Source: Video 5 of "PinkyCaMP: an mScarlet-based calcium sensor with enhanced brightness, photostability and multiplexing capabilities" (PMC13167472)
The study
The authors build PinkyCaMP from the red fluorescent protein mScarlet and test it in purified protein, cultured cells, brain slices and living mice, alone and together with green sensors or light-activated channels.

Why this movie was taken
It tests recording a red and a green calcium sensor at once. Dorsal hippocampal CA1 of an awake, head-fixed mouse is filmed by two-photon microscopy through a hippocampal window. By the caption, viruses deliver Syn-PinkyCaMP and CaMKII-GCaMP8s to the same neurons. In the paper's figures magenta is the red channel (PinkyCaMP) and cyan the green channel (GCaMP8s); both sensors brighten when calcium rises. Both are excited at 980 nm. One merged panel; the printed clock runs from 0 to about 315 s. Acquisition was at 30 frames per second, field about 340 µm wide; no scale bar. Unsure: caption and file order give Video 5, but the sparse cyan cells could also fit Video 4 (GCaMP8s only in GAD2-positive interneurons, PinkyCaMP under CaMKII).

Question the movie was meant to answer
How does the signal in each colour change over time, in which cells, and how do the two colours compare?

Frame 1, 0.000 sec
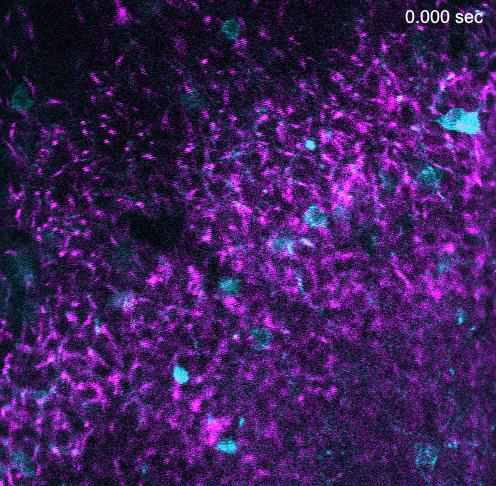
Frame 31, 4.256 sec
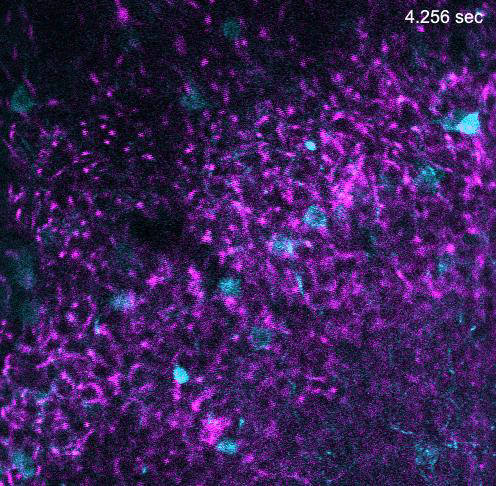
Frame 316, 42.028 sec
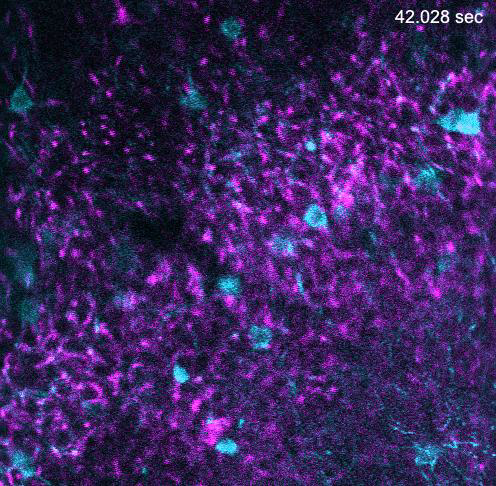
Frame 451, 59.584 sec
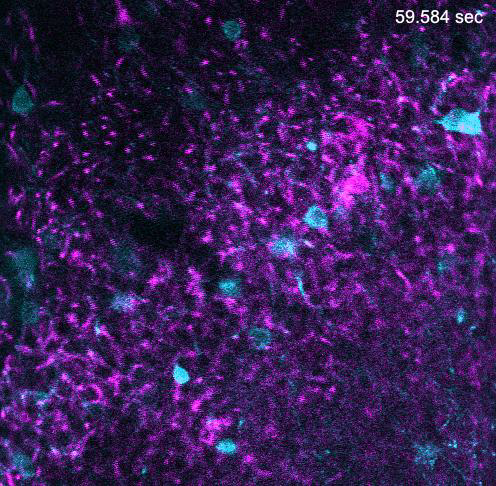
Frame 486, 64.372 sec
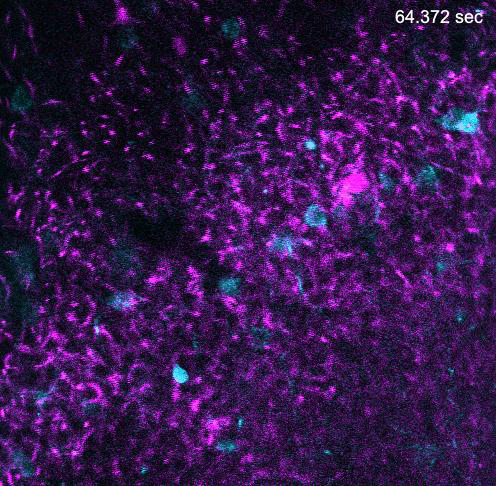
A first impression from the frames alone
The two sensors report two different activity regimes, not two views of the same cells. Seen: PinkyCaMP somata flash singly (mid-right near 60, 84, 100 and 221 s; ring-shaped soma near 26, 235 and 286 s; right-hand cell about ten times) with no GCaMP8s flash in place. GCaMP8s somata rise and fall together, with no PinkyCaMP flash in most of them. Known: a cell carrying both sensors should report each event in both. Inference: the populations are largely separate, probably pyramidal cells with PinkyCaMP and interneurons with GCaMP8s, so this file fits the design of Video 4 better than its own caption. If so, it is a dual-population recording and cannot benchmark one sensor against the other.

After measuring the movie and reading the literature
Swapped video labels: separate red and green neurons
The film labelled as two calcium sensors in the same brain cells in fact shows the paper's other experiment, with red excitatory cells and green inhibitory cells, because Supplementary Videos 4 and 5 appear to be exchanged.

In this movie of mouse CA1, red and green report largely different cells. Red cell bodies (PinkyCaMP) flash singly. Most green ones (GCaMP8s) brighten together in three epochs, near 40-59, 179-184 and 227-247 s. What I could not test comes first: raw channels, metadata and interneuron staining were unavailable, so cell identity rests on the paper's genetics.

Of the 25 strongest red sites, 23 had scorable flashes, and in 22 of those green changed by less than a tenth of red. One site, with a ratio of 0.41, looks like neurites. Clipping does not hide green signals: in 6 of 6 cells with enough unclipped frames, green stayed at or below about 4% of red. No red site lay within 8 px of a green one. Green sites shared their time course (median pairwise correlation 0.84); red sites did not (0.01).

Some results count against strict independence. Red-green correlation beat chance at 12 of 25 red and 19 of 25 green sites, although the companion signal was small: below 20% in all 14 scorable green sites. Leak, neuropil and real co-activity were not separated, and a few double-labelled cells remain possible.

The positive control is the file labelled Video 4. There the same code found both colours rising together at 50 of 50 detections, 36 distinct sites. Its caption describes separate populations, where this should not happen.

The figures settle the identity of the files. I read every cell outline in Extended Data Fig. 7, the Gad2-Cre experiment. My detections coincide with 9 of 13 red and 7 of 9 green outlines, against 5% by chance. Movie traces at the 13 red outlines show the plotted transients, by eye, in 12; one is undecided. All three interneuron epochs match. The file labelled Video 4 matches Extended Data Fig. 8, the same-neuron experiment. I conclude, at about 98%, that files or captions were exchanged; how is unknown.

The first reader was right that the populations are largely separate, that the file fits Video 4's design, and that it cannot benchmark one sensor against the other. But the nearest known paper is the source itself, whose text and figure already report this activity. Running-linked CA1 interneuron activity is also known (PMC6428725); running was not recorded in this movie.

What is left is a correction to the record: the exchanged label, and a 10-second bar in Fig. 7g that implies 140 s where the movie lasts 315 s. All statements about separate cells concern one movie from one mouse.

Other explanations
A. Caption correct: same cells, uneven expression. About 0.01. For: the Fig. 8 legend allows uneven expression. Against: 12 of 13 PYR traces and 3 of 3 epochs match Fig. 7, and the other file matches Fig. 8.
B. Green transients hidden by red clipping or compression. About 0.02. For: 41-70% of pixels clip at the brightest flash. Against: unclipped frames in 6 of 6 testable cells show green at most about 4% of red; the control recovers green (ratio >=0.2) at 21 of 23 scorable red sites, the other two at 0.1-0.2. A change of a few percent cannot be excluded.
C. A minority of cells carries both sensors. About 0.15. For: 1 of 23 scorable red sites has ratio 0.41; 8 of 25 green sites have r>0.5. Against: 0 of 14 scorable green sites have ratio >=0.2; the y450 x68 difference map shows neurites, no clear soma; the paper describes minor GCaMP leak into red. Not resolved.
D. Motion or focus makes the green epochs. About 0.02. Against: lateral shifts at most about 1 px, red sites do not rise together. Axial motion was not measured directly.

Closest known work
PMC13167472 (opened; nearest): reports and plots this very recording in Extended Data Fig. 7. Same: field, cells, event times, separate populations, low crosstalk. Left as new: only the exchanged video label and the inconsistent 7g time bar.
PMC6428725 (opened, passages): 9 CA1 oriens/alveus interneurons in awake mice, larger somatic calcium signals in locomotion than immobility. Same: state-dependent interneuron activity. Differs: no pyramidal channel; our movie has no speed record.
PMC11663848 (opened, passages): dual-channel miniscope, static red cell-type marker plus green GCaMP in prefrontal cortex. Same: two populations in two colours. Differs: only one calcium sensor.
PMC10808551 (abstract only, not opened): hippocampal PV interneurons increase activity with running speed.

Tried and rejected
Green hidden by red clipping: rejected in 6 of 6 testable cells. Lateral motion: rejected. r=-0.53 at y434 x208: attributed to a bright green soma about 16 px away in its surround ring. Whole-frame red-green correlation (0.46 main, 0.89 control) is not cell-specific, so I gave it little weight. My own first account listed only 5 matching outlines; the full count is 9 of 13 by detection and 12 of 13 by trace. Its '50 sites' in the control are 36 distinct ones. GAD event ratios at published outlines were scorable in only 3 of 9 and are not used. First motion script ran out of memory.

